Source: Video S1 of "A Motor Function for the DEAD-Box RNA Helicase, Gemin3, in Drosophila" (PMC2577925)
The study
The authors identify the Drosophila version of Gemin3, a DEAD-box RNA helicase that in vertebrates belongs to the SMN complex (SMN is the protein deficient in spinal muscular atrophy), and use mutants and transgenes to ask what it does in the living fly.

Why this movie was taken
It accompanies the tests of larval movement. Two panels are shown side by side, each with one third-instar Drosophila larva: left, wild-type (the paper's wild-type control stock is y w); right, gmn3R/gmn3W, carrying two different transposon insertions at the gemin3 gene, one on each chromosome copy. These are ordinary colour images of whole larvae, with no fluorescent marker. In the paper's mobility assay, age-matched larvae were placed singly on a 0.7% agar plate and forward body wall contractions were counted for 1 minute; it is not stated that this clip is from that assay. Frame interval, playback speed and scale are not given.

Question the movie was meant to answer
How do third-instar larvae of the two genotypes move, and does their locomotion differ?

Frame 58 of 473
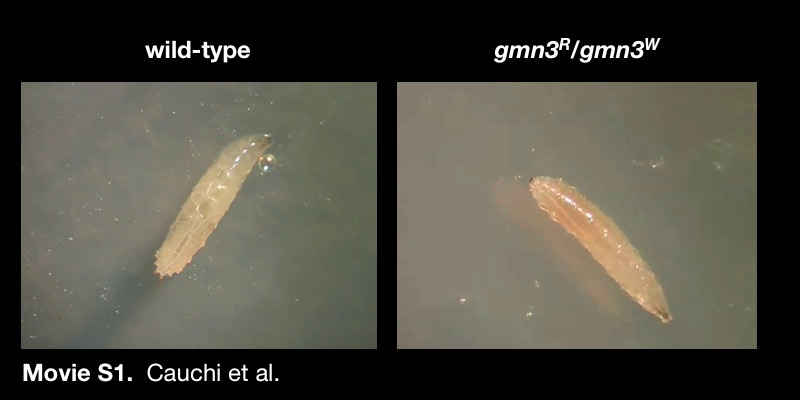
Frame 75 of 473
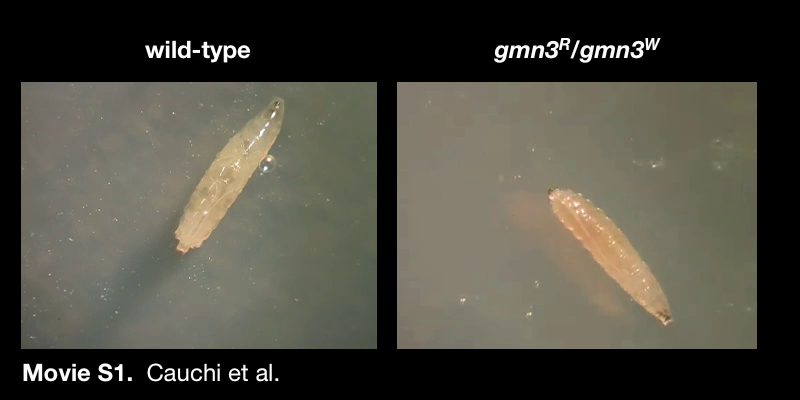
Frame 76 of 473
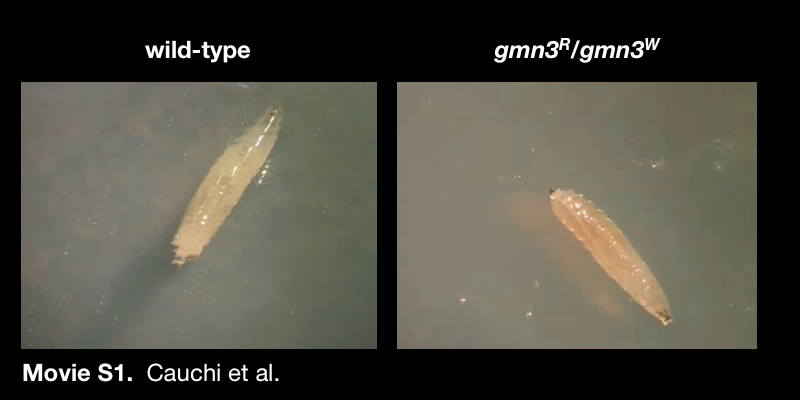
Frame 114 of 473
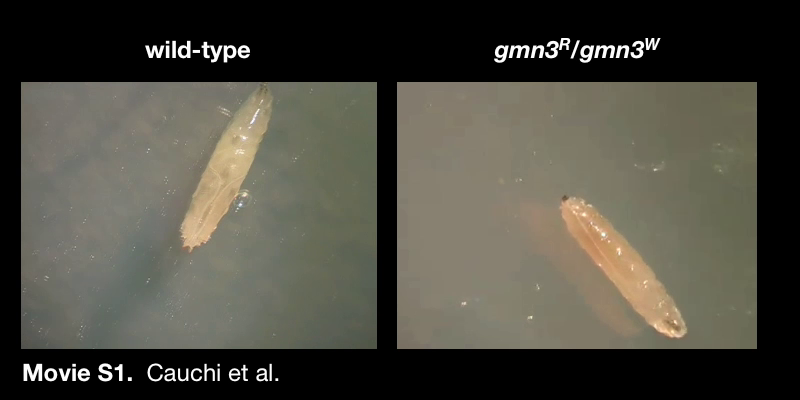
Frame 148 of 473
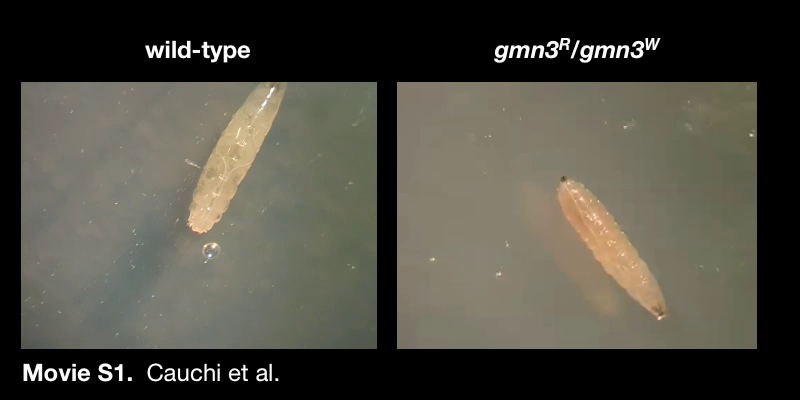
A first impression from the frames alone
The mutant's head thrust is about as brief as a wild-type surge, while its segmental wave is more than twice as slow. In the notes, mutant head thrusts take about 8-12 frames (37-49, 246-254, 370-382, 429-440). Wild-type surges take about 6-11 frames (29-40, 187-198, 277-283). The mutant wave takes about 50 frames to cross the body, against about 20 in wild-type. A different playback speed would stretch every phase equally, so it should not slow the wave and spare the thrust. This gives the movie a partial internal control for the missing frame rates. My inference is that fast shortening and hydraulic extension are relatively spared, and that handing activity from segment to segment is the slowed step. That points to intersegmental circuits, sensory feedback or local recruitment more than to globally slow muscle. The caveats are that thrust and surge are not identical movements, and thrust edges are uncertain by several frames.

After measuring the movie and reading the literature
Mutant larva's crawl phases slow by unequal amounts
In the one filmed gemin3-mutant fly larva, every crawling cycle has a long gap between body waves and slower segment movement, while the head thrust is lengthened little or not at all, so one playback-speed error cannot explain the whole difference from the one wild-type larva.

Limits first. One larva per genotype was filmed, at unknown frame rates, and no other movie shows larvae. Nothing here can be assigned to the genotype, and the cause is untested.

A larva crawls by a wave of contraction from tail to head; at speed, head and tail advance almost together. The first reader said the mutant thrust is as brief as a wild-type surge while the wave is more than twice as slow, and blamed the handover between segments.

After removing camera motion, I tracked head, tail and body edges. The thrust is close to wild-type by 10-90% duration (1.13; 0.82-1.0 with equal windows), but by half-peak width it is 1.33 times longer and its peak speed is 0.80. No mutant thrust of 7 exceeds the longest wild-type one by width. 'Similar' is fair; 'spared' is too strong.

The wave is 1.56 times slower (1.24-1.93), not more than twice; 5 of 7 mutant waves are slower than every wild-type wave and 2 overlap. The reader probably counted the pause before the thrust. By half-peak width, thrust and wave intervals overlap, so this pair alone does not rule out a playback difference. The cycle does: 2.67 times longer (2.42-2.98). Wave arrival to next tail step takes 25-45 frames in 6 of 6 mutant gaps and at most 18.6 in wild-type. In 7 of 7 mutant strides the head leads the tail; in wild-type 18 of 20 are nearly simultaneous.

The handover reading does poorly. Each segment's own movement is longer in 7 of 7 mutant strides than in any wild-type stride (15 vs 9 frames), in proportion to the wave. A whole-body texture measure contaminated by gut and wave mis-tracking did not show this (1.07).

The long gap fits known slow crawling: PMC10409504 finds interwave time the main variable. The fit is incomplete. Slower wild-type strides have slower waves but not longer segment movement or a significantly longer gap, and only two slow strides exist, one including a bend.

The paper reports fewer contractions and 'sluggish' larvae; Figs 3 and S1 show only alleles. Its rate ratio, about 1.6 by eye, is below 2.7 here. A playback slow-down near 1.5x plus a longer gap remains possible.

I conclude that the phases stretch unequally in this clip, chiefly through the gap between waves; this is a known kind of slow gait, described in one new mutant larva.

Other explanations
1. Longer gap plus a playback slow-down of about 1.5x in the mutant panel: about 28%, not excluded. Then wave and segment timing would be near wild-type and the cycle ratio about 1.7, close to the ~1.6 I read by eye from Fig. 4A. Head half-peak width (1.33, 1.0-1.5) is compatible; the 10-90% values would make the thrust faster than wild-type.
2. Reader's reading, selective slowing of segment-to-segment handover with muscle spared: about 7%. Against: each segment's own movement is prolonged in 7 of 7 strides as much as the wave, and head peak speed is also down (0.80).
3. Uniform playback difference alone: about 3%. Against: head ratio 0.8-1.33 (upper bound 1.62) vs cycle 2.67 (2.42-2.98). It is the cycle/gap, not the wave, that excludes this firmly.
4. A single sick, delayed, cold or differently wetted larva as sole cause: about 10%; cannot be tested at n=1.
5. Tracking artefact: about 2%. Gaps and thrusts are visible by eye, and the same edge tracking resolves wild-type waves.

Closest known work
Nearest: PMC10409504 (eLife 2023; passages read). Same: slow larval crawling mainly lengthens the interwave phase, and wave and interwave vary independently. Differs: normal larvae and circuit manipulations, wave duration fairly constant at long strides, no gemin3 or SMN-complex mutant. Left as new: only a stride-phase description of one gemin3 larva.
PMC2577925 (source, opened): contraction rate only.
PMC3616270 (passages): wave and segment timing in newly hatched larvae; head and thorax left out; no mutant.
PMC3877121 (passages): Gemin2/3/5 loss of function; mobility decline without phases in the passages seen.
PMC7644725 (passages): Smn RNAi and minor-spliceosome mutants, larval path length; cites reduced motor rhythm in Smn mutants.
Ten or fewer title/abstract searches found no stride-phase study of gemin3 larvae; not an exhaustive search.

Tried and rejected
Biased first registration replaced by speck registration. Optical flow returned nothing. Wave ridge-following jumped between waves and gave a meaningless transit ratio. That call's segment-FWHM ratio was 1.07 (0.88-1.15), against my reading; it sampled whole-body texture that includes moving gut and used faulty ridges, so I rely on edge strips, but the disagreement is noted. Whole-body texture also gave run lengths of about 14 vs 11 frames. Width-based wave speed failed on the mutant. The tail ratio of 2.36 was weakened by an unequal window and dropped as evidence.

